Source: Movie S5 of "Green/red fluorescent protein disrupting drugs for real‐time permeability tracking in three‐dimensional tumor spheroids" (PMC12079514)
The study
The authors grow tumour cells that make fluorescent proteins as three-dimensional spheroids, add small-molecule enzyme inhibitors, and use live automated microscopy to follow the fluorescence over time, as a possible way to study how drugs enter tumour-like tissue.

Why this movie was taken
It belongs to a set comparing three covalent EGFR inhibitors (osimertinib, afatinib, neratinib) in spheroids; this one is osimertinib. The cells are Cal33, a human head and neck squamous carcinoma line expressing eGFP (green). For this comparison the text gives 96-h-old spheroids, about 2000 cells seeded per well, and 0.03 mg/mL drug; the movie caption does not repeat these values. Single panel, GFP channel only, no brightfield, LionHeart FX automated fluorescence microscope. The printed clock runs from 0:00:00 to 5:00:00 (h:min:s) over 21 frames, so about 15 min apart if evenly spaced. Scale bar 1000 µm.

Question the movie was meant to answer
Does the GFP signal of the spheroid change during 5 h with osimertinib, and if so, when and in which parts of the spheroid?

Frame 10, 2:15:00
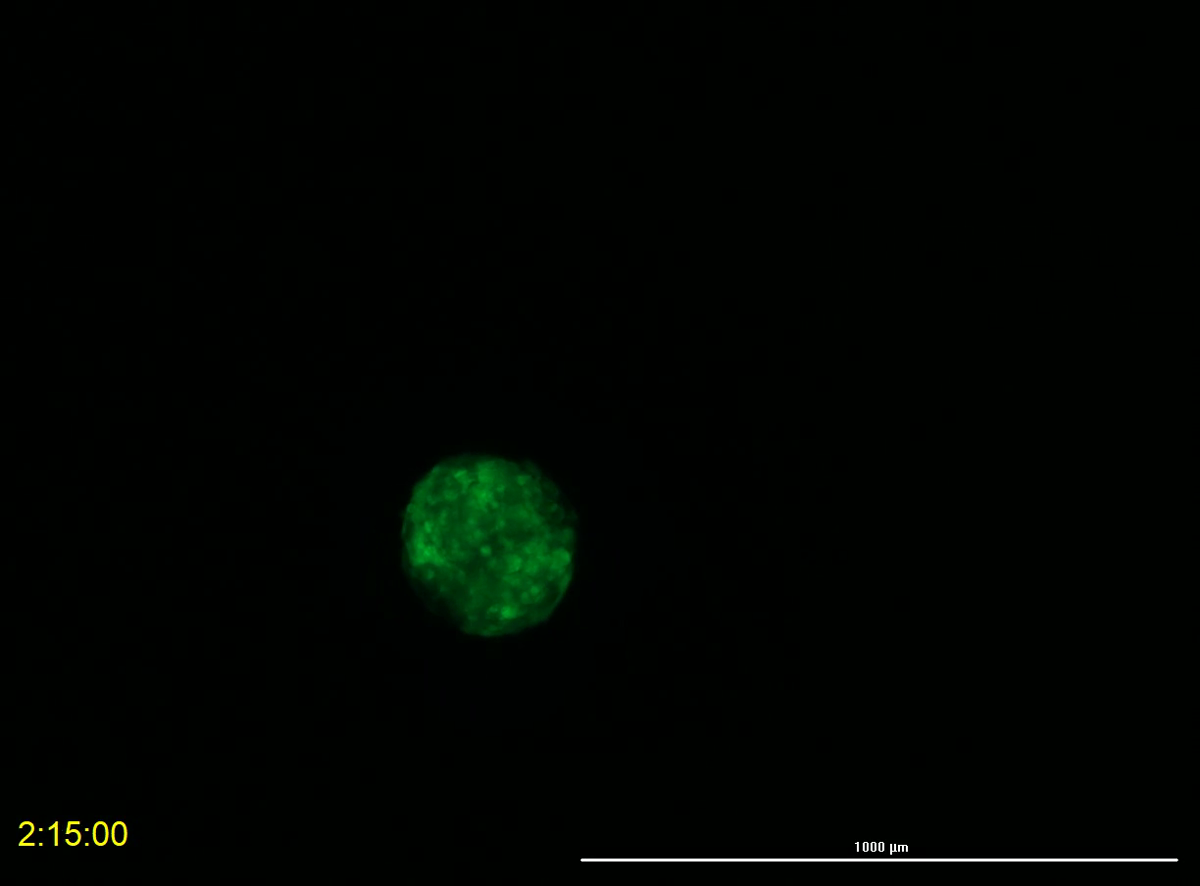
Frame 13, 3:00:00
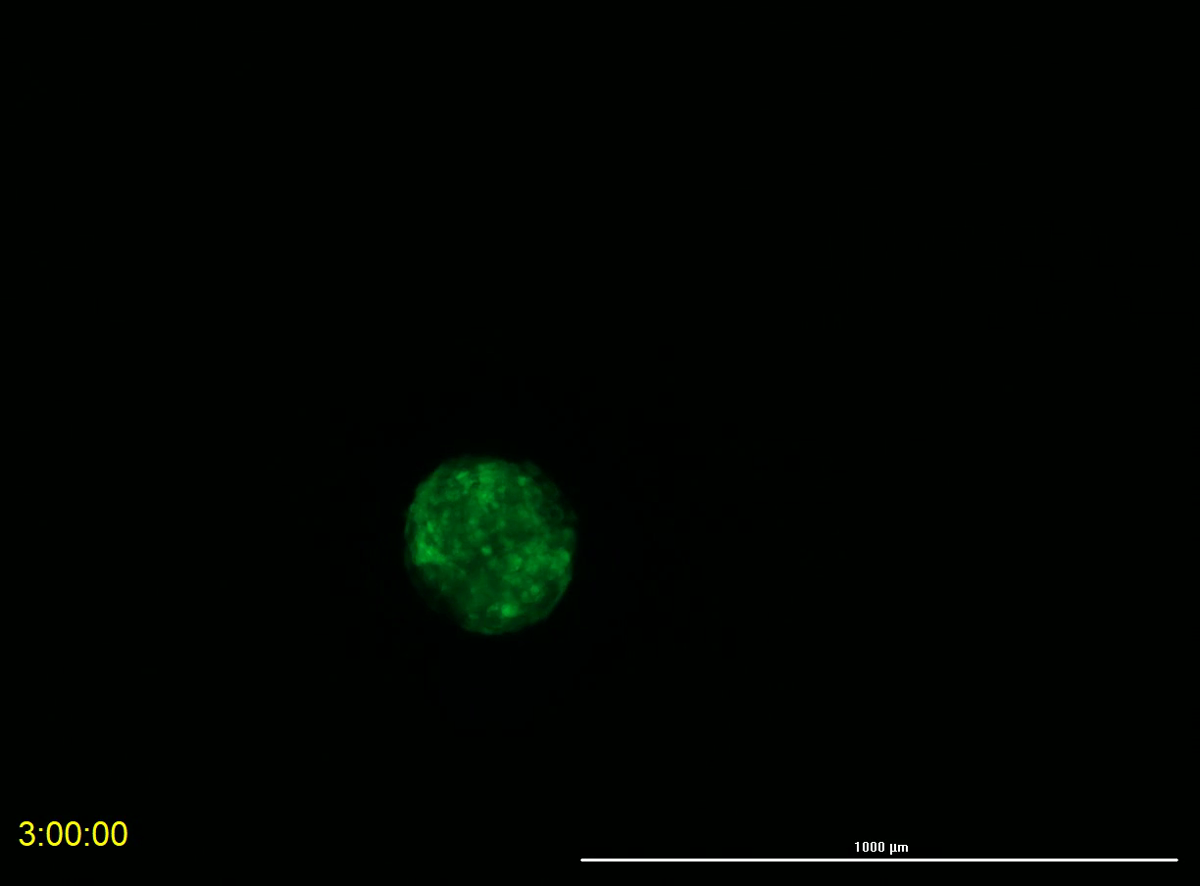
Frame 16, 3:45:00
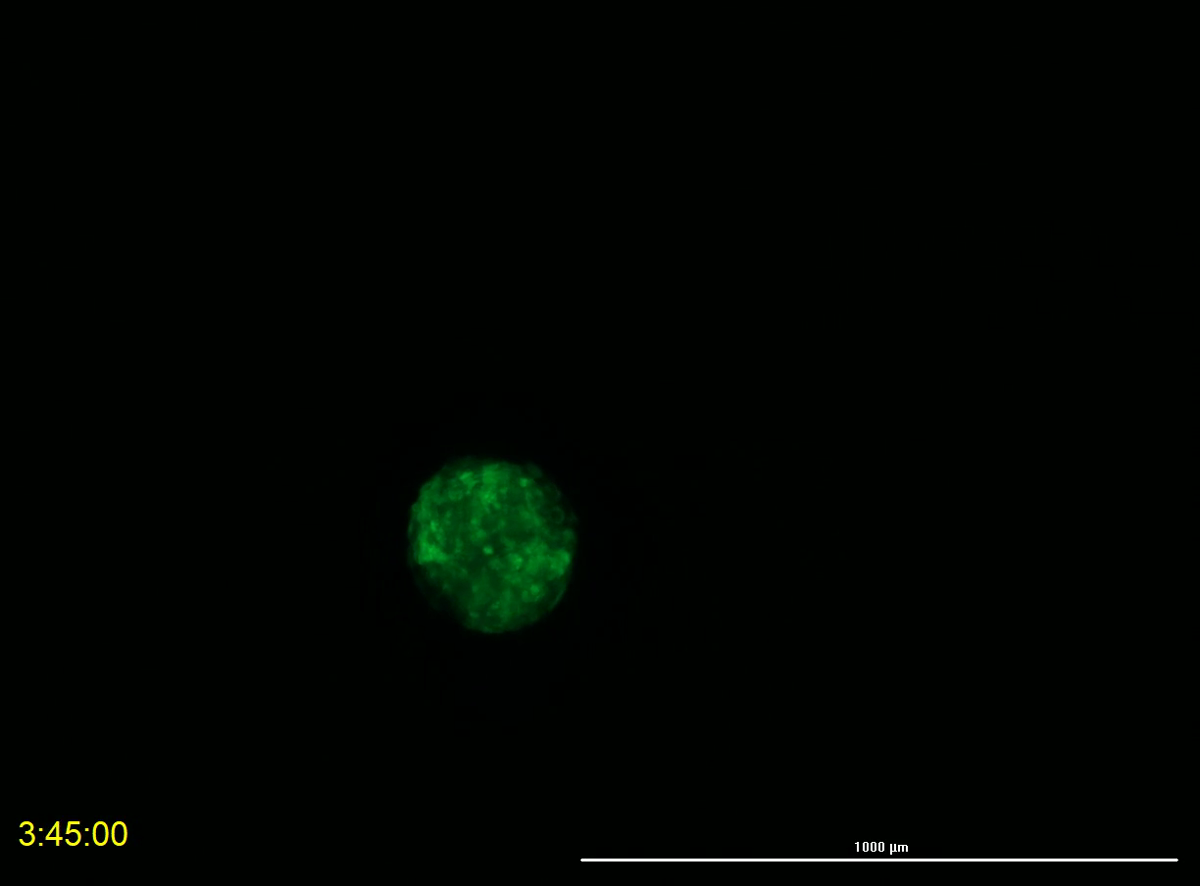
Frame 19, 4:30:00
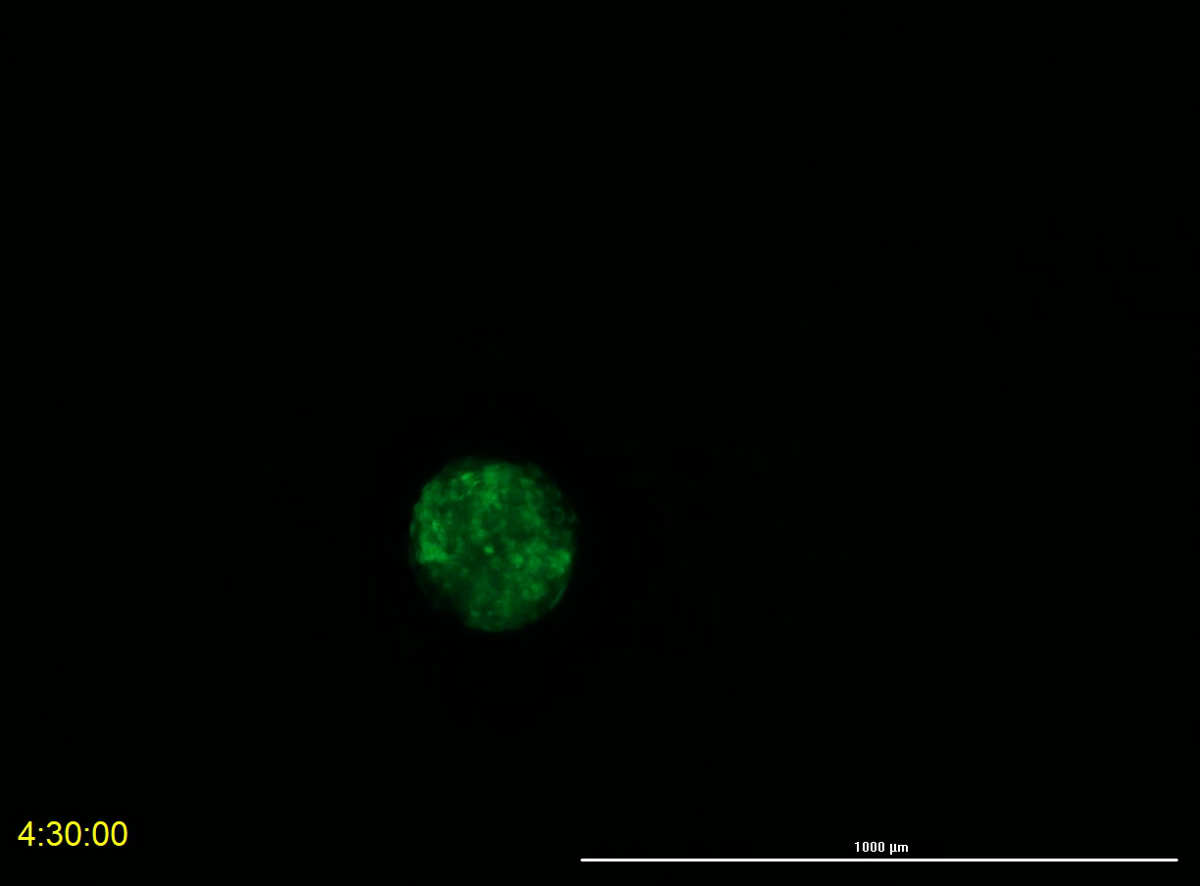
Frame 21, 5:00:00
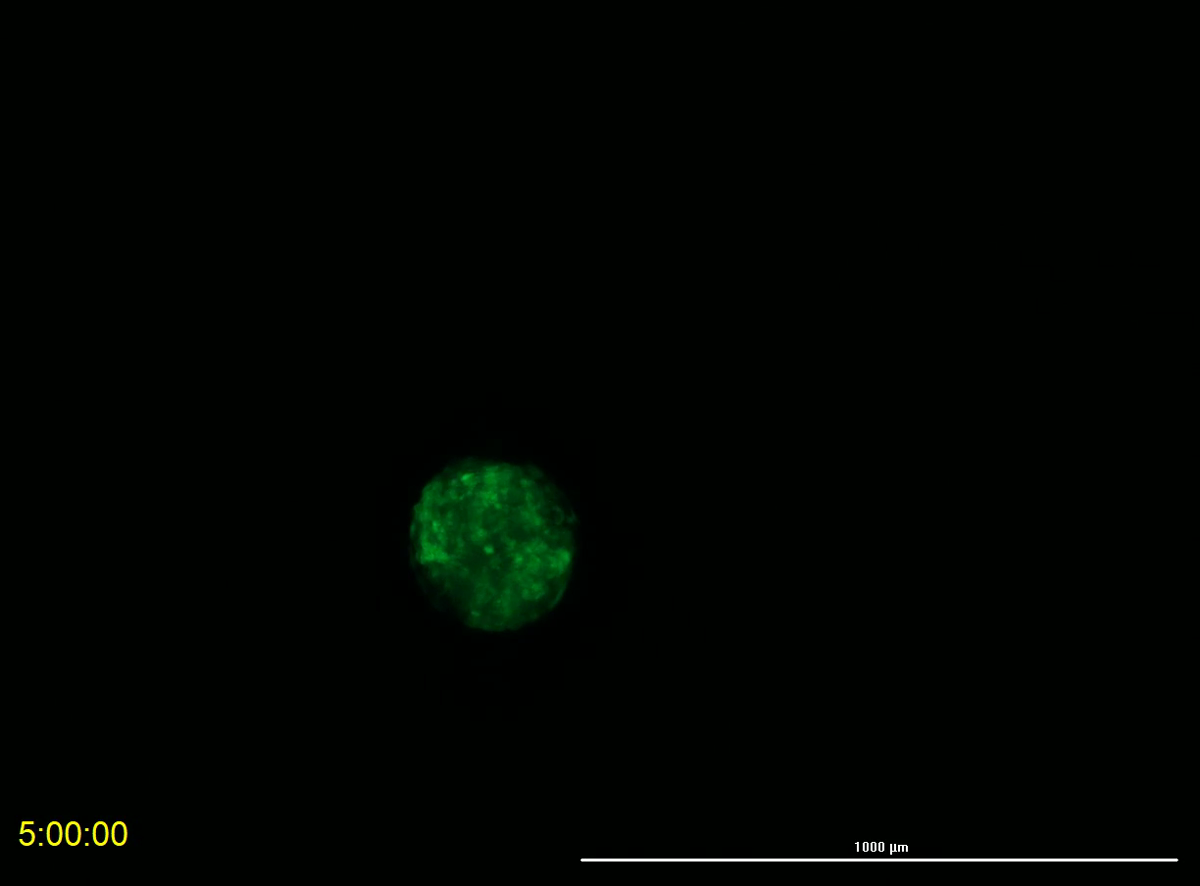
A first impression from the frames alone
Edge cells persist as attached hollow rings for hours. Seen: several round outlines with dark interiors appear outside the brighter mass by about 2:00-2:15. They stay in place to 5:00, and one becomes a clear open ring about 25 µm across. A cell that simply leaked soluble eGFP should fade evenly, so a fluorescent border needs explaining. Inference: possible causes are a large vacuole pushing cytoplasm to the edge, eGFP trapped in a cortical or cross-linked layer after the membrane failed, a big bleb, or an empty cell outlined by light scattered from bright neighbours. Vacuole formation under osimertinib is reported in glioblastoma cells (cited in the summary).

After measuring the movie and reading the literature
One persistent green ring, cause unresolved
As one drug-treated tumour spheroid dims, a single cell-sized green ring near its edge becomes visible after about two and a half hours and stays to the end, but a shape test could not tell it from chance texture and the movie cannot show what it is.

The test that matters most came out against the finding. A strict closed-ring detector finds only one ring in the margin of this spheroid, while 40 of 40 random textures with the same power spectrum contain a ring at least as strong. A different statistic did separate this ring from texture at frames 13 and 17 but not at 9 and 21. The ring's shape therefore cannot be called better than chance, and its persistence adds little because the whole mottled pattern is static.

What is seen is still clear to the eye. One round outline, 22-25 µm across, lies about 27 µm inside the upper-right edge. It is detected in 11 of 11 frames from 2:30 to 5:00 and in none of six earlier frames tested. Its outward rim stays at 40-43 grey levels from 2:00 on, while the interior drops from 36.9 to 30.5 by 2:30 and then holds. The centre keeps about 70% of the rim brightness, so 'hollow' is too strong. 'Several' is not confirmed: other margin candidates are arcs or a nub, and two further outlines lie deep among bright cells.

Between 2:15 and 2:30 a bright body beside the ring vanished as the centre dimmed. I infer that the ring was at least partly uncovered. Scatter from neighbours fits poorly, because the outward side is as bright as the side facing the mass; blur alone also fails. Movie S6, the same spheroid in brightfield, shows no vacuole or bleb outline there, and a brighter brightfield centre appears only after 4:00.

Two readings remain about equal: a dying or vacuolated cell with a dim interior, or neighbours projected together in low-magnification widefield images (a 4X objective is named for brightfield). Cell death is plausible because the drug leaves roughly 10% viability in 2D Cal33. Vacuole, membrane failure and trapped eGFP are all untested; no dye was used.

Repetition cannot be tested: there is one osimertinib Cal33 spheroid and no untreated movie. Neither of the two other-drug movies measured shows a persistent ring, which is not evidence of drug specificity.

Figures 2, 3, 4 and 8 show no resolvable ring, and the text read does not describe one; supplement images could not be viewed. The nearest paper, PMC10480197, reports osimertinib vacuoles in glioblastoma cells at 24 h. What is left as new is one unexplained ring, of low interest.

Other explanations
(a) Several neighbours projected round a dim cell or gap (about 0.42). For: random-texture result (40/40 frames); Methods name a 4X objective (given for brightfield), so widefield images probably sum several cell layers (inference); similar outlines occur deeper among bright cells. Against: p<1/60 at two frames with another statistic; none persists in two other movies.
(b) Empty cell lit by scatter from bright neighbours (about 0.05). Against: outward side E 43, SE 45, NE 45 equals or exceeds mass side W 41, NW 39 at frame 21.
(c) eGFP held in a cortical or cross-linked shell after membrane failure (about 0.06). For: rim stable. Against: interior keeps 70% of rim signal and is also stable; no integrity dye.
(d) Focus change or compression alone (about 0.02). Against: brightfield sharpness flat, 15.2-15.8; blurring frame 21 to frame-9 sharpness gives rim 38.6 and interior 29.8, against 46.2 and 36.9 measured. For: GFP fine detail does rise from 0.0282 to 0.0681, and true defocus of an out-of-plane veil is not excluded.

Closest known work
PMC10480197 (opened, passages): osimertinib at 5 µM produces cytoplasmic vacuoles with dilated ER and mitochondria in LN-229 and U87MG glioblastoma cells at 24 h, by phase contrast and electron microscopy. Same: the drug and a possible vacuolated cell. Differs: other cells, 2D, 24 h, lower dose, no GFP ring. Left as new: at most one long-lived GFP ring in one HNSCC spheroid at 2.5-5 h, not shown to be a vacuole. PMC12079514 (source, opened): same movie, ring not described. PMC3118192 (methuosis; not opened, abstract only). Searches in checks gave no report of such rings.

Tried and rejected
First view at wrong crop discarded; the mask table in a check cuts off the spheroid bottom and is not used. A simple detector scored arcs and compression blocks in other movies, so a stricter one was used; its own texture null then showed that it has many chance hits, so its detections count as position and timing only. Apparent growth of the ring from 22 to 28 µm with a free centre vanished after registration. A check failed on an argument; a check gave no output and was rerun as 45.

